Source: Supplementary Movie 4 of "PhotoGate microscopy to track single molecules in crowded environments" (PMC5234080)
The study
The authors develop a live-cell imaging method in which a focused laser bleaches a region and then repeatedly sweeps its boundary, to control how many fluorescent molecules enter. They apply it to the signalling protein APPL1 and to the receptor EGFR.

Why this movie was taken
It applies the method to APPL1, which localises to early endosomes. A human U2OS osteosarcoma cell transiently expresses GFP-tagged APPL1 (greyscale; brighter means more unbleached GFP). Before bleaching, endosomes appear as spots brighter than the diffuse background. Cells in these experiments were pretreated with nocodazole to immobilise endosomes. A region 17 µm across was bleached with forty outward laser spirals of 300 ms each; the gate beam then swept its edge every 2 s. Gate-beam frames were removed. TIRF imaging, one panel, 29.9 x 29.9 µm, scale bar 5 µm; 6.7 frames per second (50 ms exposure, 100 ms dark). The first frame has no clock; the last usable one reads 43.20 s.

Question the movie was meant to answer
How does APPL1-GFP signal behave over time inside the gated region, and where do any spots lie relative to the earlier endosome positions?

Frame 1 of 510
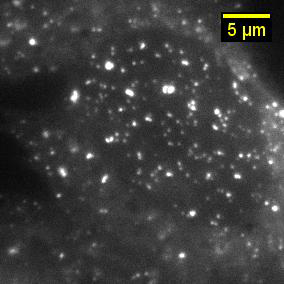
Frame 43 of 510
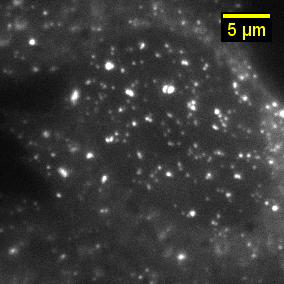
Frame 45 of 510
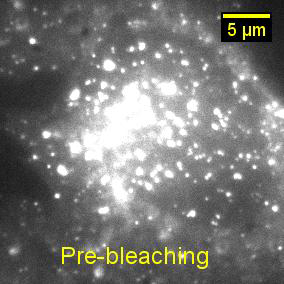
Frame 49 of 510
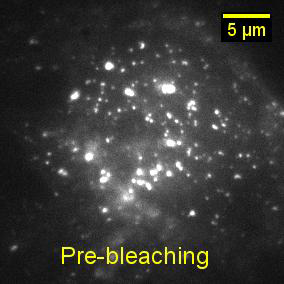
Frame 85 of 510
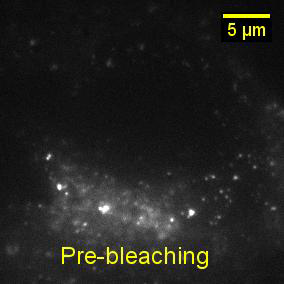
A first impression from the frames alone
A bright border endosome relocates about 1.4 µm away from the clearing and then settles, despite nocodazole. Seen: by rough reading of the close-ups, the bright APPL1 body is displaced about 1.4 µm outward between the unbleached cell and the last frames. Most of the shift is done by about 12-17 s and little follows. It is stretched along the same direction at 1.95-3.60 s. Notes 0-18 report only jostling of 0.2-0.5 µm and do not mention this. Known: microtubule transport should be blocked by nocodazole. Inference: actin-driven movement, surviving microtubules, or being pulled onto a neighbour are possible, because a pair of small endosomes sat near the final position before bleaching. The duller alternative is that the gate erodes the inner end of a two-part structure while the outer part brightens, so the centroid moves but the membrane does not.

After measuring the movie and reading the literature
One bright endosome shifts outward, bends and compacts
In one cell drugged to hold its endosomes still, one bright endosome cluster at the edge of the bleached zone ends about 1.5 micrometres further out and later bends into a compact shape; a few other endosomes also move about a micrometre, and the authors already say immobilisation was imperfect.

One APPL1 body in one cell ends 1.52 µm further from the clearing than it began. Drift is not the reason: a small satellite beside it moves 0.09 µm and 104 tracks move a median 0.20 µm.

What cannot be tested comes first. There is no actin inhibitor, untreated cell, second colour, or moving pre-bleach record; frames 1-42 are one image and so are the 40 hold frames just before the clock starts. Cause and fusion therefore stay open. Nearly half the displacement also falls before the first clock frame, where uneven bleaching, a contrast change and merging with a dim neighbouring pair all shift the centroid. Strict linking breaks the body's own track.

After the clock starts the body still moves 0.84-1.09 µm, depending on method. At 20-24 s, a phase the first reader missed, the rod bends into a hook and then compacts. The new arm occupies ground that was at background before bleaching and rises 2.7-fold between 19 and 24 s, while none of 147 other spots does so. The old tip and inner end fade as it rises. A fixed two-part structure being bleached does not easily give this, so the 'two fixed positions' alternative is disfavoured for the late phase but remains possible for the earliest one.

Is it unusual? It is among the larger movers, not typical. Depending on linking, 9 of 86, 5 of 74 or 2 of 58 tracks here exceed 0.8 µm, and 8 of 131, 3 of 106 or 1 of 65 in the ungated Movie 3. So movements of about a micrometre occur in a small minority, with or without a gate. Forty rim tracks show no clear outward push, although the mean is slightly outward, 0.09 +/- 0.05 µm. Bleach-laser damage is not excluded, since Movie 3 was bleached too.

The paper says some endosomes were not perfectly immobilised. Fig. 2e and Supplementary Fig. 3 appear to show the start and end of this body without comment. The nearest opened result, PMC3167862, reports microtubule-independent short endosome movements in nocodazole with very few over 1.0 µm; PMC3098849 saw hardly any. What is left as new is a single reshaping example.

Verdict: displacement real, mechanism unknown, a single case of known residual motion. One practical inference: the paper's five-pixel filter acts on pre-bleach motion, so it would not by itself remove an endosome that moves afterwards.

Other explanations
1. Bleaching illusion (fixed parts, inner one erased): about 15% as the whole account, and a likely contributor before about 1 s. For: body starts 7.8 µm and ends 8.7 µm from the centre of the drawn ellipse, straddling the nominal 8.5 µm edge; inner lobe and satellite fade. Against: new ground occupied late, 0 of 147 other spots brightening as much, rod-to-hook shape change.

2. Drift: under 2% (satellite 0.09 µm; median 0.20 µm).

3. Gate or bleach laser pushing or damaging it: about 10%, not excluded. Against: 40 rim tracks (including this body) have median radial displacement 0.02 µm. For: their mean is slightly outward, 0.09 +/- 0.05 s.e.m., as is the all-track mean, 0.07 +/- 0.03. Movie 3 was also laser-bleached, so it controls for the gate only, not for bleaching.

4. A different vesicle arriving during the hold at t<0: about 8%; cannot be tested because frames 88-127 are one image.

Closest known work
Nearest: PMC3167862 (opened in passages). Nocodazole-treated HeLaM cells show very few GFP-Rab5 passages over 1.0 µm but keep microtubule-independent short movements that 'could be actin-based, or diffusional'. Same: short-range residual motion. Differs: Rab5, HeLaM, no shape change. Left as new: only one APPL1 example with rod-to-hook-to-compact reshaping.

PMC5234080 (source, opened): incomplete immobilisation stated.

PMC3098849 (opened): hardly any movement in nocodazole, which counts against calling this common; after latrunculin removal in nocodazole, endosome clusters spread with tubular and vacuolar domains. Differs: drug washout, EGF/transferrin cargo, dispersal.

PMC10397212 (opened): 18 APPL1-EEA1 fusions in nocodazole-treated RPE1 cells (100 nM). Differs: two colours, lower dose, no such shape sequence.

PMC2930004 (opened): overexpressed APPL1-YFP gives enlarged structures; no matching dynamics.

PMC8325962: search entry only, macropinosome tubules.

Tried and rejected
My first draft said many others move as far; a check does not support that. Counts over 0.8 µm fall with tighter linking (limits 4, 2.5, 1.5 px) from 9 of 86 to 5 of 74 to 2 of 58 here (the body is counted in the first two) and 8 of 131, 3 of 106, 1 of 65 in Movie 3. Some loose-link movers are therefore mislinks, while strict linking also cuts real movers, including this body. 

Kymograph: early frames unreadable. Half-maximum trailing edge: contaminated by the satellite until about frame 240. Flux conservation: clipped, gain-cycled. Spot matching without tracks: ambiguous. Movie 3 crops: several targets left the crop and one is a curved cell-edge object, so not used as evidence.

